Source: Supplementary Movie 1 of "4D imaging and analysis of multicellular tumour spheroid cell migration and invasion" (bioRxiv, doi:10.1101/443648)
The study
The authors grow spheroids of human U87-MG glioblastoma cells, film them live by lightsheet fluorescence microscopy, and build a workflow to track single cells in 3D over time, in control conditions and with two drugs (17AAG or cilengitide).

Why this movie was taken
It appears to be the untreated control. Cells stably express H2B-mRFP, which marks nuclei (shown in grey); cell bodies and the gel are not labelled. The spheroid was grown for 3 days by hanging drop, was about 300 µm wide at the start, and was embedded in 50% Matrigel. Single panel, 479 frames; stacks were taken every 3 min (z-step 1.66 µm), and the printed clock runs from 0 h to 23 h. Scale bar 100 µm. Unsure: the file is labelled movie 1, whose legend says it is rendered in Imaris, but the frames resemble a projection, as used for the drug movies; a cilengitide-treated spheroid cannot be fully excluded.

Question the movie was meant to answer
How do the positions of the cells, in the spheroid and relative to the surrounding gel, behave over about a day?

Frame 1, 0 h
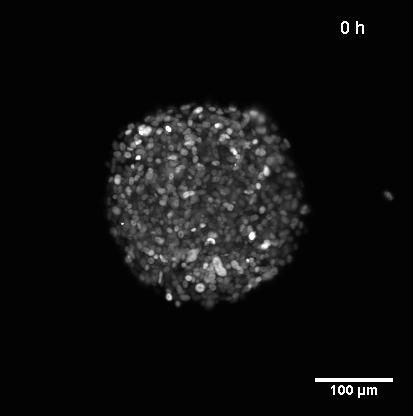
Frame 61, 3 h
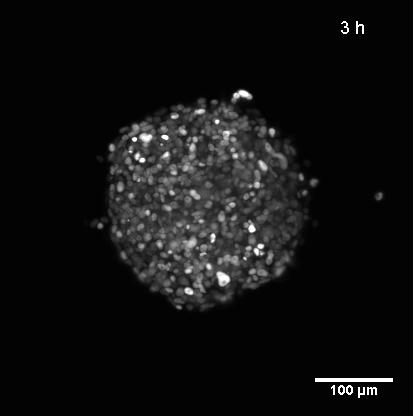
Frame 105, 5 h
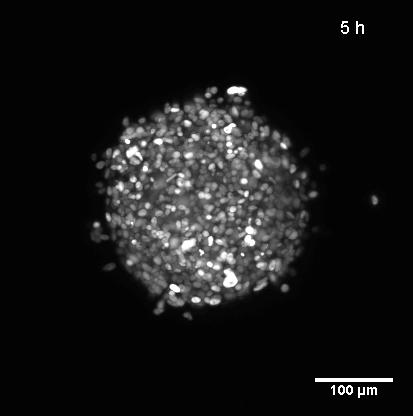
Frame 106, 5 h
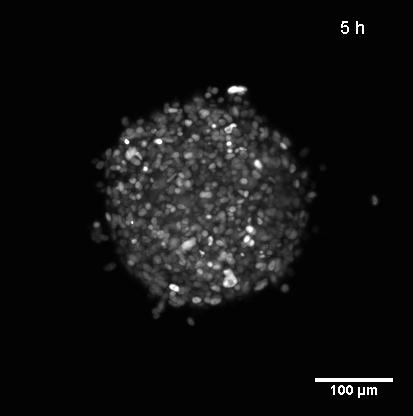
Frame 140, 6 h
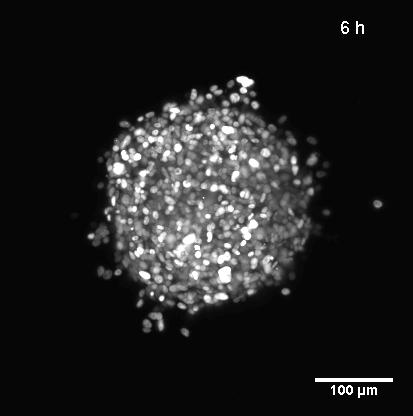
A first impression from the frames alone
The persistent debris-like point creeps inward while surface cells invade outward. Seen: the point stays recognisable for about 19 h. By my reading of the sheets it shifts about 35 µm from near the left rim toward the centre, with little net sideways movement. It moves early, slows, then speeds up after about 13 h. This corrects note 13, which said it sat almost in place. Inference: an inert particle cannot crawl, so it may report a slow inward flow, the compaction of the core, or neighbours crawling outward past it. In cell aggregates, inert beads and dead cells are known to be carried inward in some conditions. Alternatives are a particle inside a living, moving cell, or slow rotation of the spheroid carrying a surface point across the projection.

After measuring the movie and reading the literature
One bright speck wandered inward, probably by chance
In this film of a living ball of brain-tumour cells, one tiny bright speck shifted about 35 micrometres toward the middle of the flattened image over 19 hours, but nearby nuclei show no matching inward flow or turning and 13 other small specks show no average inward drift, so chance jostling explains it best though one track cannot prove it.

Three tests that would settle the cause cannot be run on these files: a 3D track of the speck, a cell-body label, and a second untreated spheroid. What follows is one speck in one projected movie.

The observation holds. A bright point 2-3 µm wide starts about 20 µm inside the left rim and lies 35 µm nearer the centre at frame 385. It moves in two spells, 14 µm in the first 5 h and 23 µm between 12.5 and 17.2 h. Twelve of 19 hourly steps are inward. It dims at frames 262-283 but can be followed by eye through most of that gap. After frame 386 it meets a bright nucleus, and the object then tracked moves outward by about 13 µm; whether that is the same speck is unsure.

Inward flow as the cause is not supported. In the fast spell the speck moves at 4.5 µm/h and nuclei in the same wedge at -0.1 ± 0.6 (n = 281). Over the whole window they average 0.5 ± 0.4 (n = 1,080) against 1.8. The method does see outward invasion at about 2 µm/h. In the early spell nearby nuclei move inward at 2.4 ± 1.1 µm/h, so a short local flow there is not excluded. Core nuclei do not stream as a turning ball requires.

Undirected motion is the likeliest account, at about 70%. The speck's spread grows like that of nuclei (exponents 1.04 and 1.00). Random nuclear walks give so large an inward shift in 4.5-6% of runs. Thirteen other small specks in three movies average 0.0 ± 0.3 µm/h, and 1 of 13 goes inward as fast. Evidence against chance: a walk of the speck's own steps gives only 1.3-1.6%, and its mean inward step has t = 2.9. These ignore that this track, axis and end frame were chosen because they moved. Carriage in a single cell remains open, since the co-motion test has no power.

The paper does not mention the speck. It reports random motion, radial velocities summing to about zero, and one control cell drifting inward about 25 µm before invading. Inward carriage of inert beads in spheroids was known. What remains new is one undescribed track with no shown mechanism.

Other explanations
1. Inward tissue flow or core compaction (about 7%). For: inert beads infiltrate other spheroids; left-wedge nuclei have a small inward mean, 0.53 ± 0.36 µm/h, and 1.14 ± 0.85 in the first 5 h, where nearby nuclei give 2.4 ± 1.1 at frames 31-90, close to the speck's 1.8. So the early spell is not separated from a local flow. Against: in the larger, fast spell the wedge gives -0.08 ± 0.64 against 4.45. The method does detect outward invasion beyond 130 µm at about 2 µm/h. Flow below about 1.2 µm/h, or in one depth layer, is not excluded.
2. Rigid rotation (about 3%). By my estimate it needs core nuclei to move at 2.6 µm/h or more; measured 0.34 ± 0.30 overall, 0.61 ± 0.53 in the fast spell. Assumes core nuclei seen are on the speck's face.
3. Speck inside or stuck to one migrating cell (about 17%). Correlation with nuclei 3-10 µm away is 0.03 (n = 43), but ordinary nuclear pairs give only 0.07, so the test has no power. Contact with a bright nucleus at frames 377-392.
4. Different specks in turn before frame 385 (about 3%): near-continuous track and steady size, three-frame gap. After 386 this is live.

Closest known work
Nearest, opened: PMC7455028 (passages), which models the Dorie et al. experiments where inert microbeads are carried into spheroids by rim growth and core death. Same: passive inward motion of a small object. Differs: many beads, freely growing spheroids; here one projected speck with no measured mean inflow. Dorie's papers were not opened. Source paper, opened: same system, random nuclear motion, a cell going inward and then out (Fig. 2E); differs in following nuclei. PMC12369984, opened (passages): invading MDA-MB-231 cells follow a random walk, blebbing cells step nearly equally in and out; other cell type and region. PMC5290143 and PMC5607343, search openings only: stress sensors in spheroids. What is left as new: one undescribed debris-like track, no established mechanism.

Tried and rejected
Rotation and bulk inflow from nuclear velocities: no match in the fast spell; the early spell cannot be separated. Co-motion with neighbours: no power. Automatic long-lived spots in three movies: many are nuclei by size, so only those of small area were kept. The re-tracker of a check lost the target at about frame 276 and merged two seeds, so its late segments are weak. Segments in a check are shorter than the target's track and most come from 17AAG, where cells are slower. Automatic positions at frames 262-283 and after 386 were rejected; four anchors were set by eye in the gap. Moving-centroid radius rejected as headline. Movie 3 after about frame 405 left out because of a field shift. Duplicate frames: none.

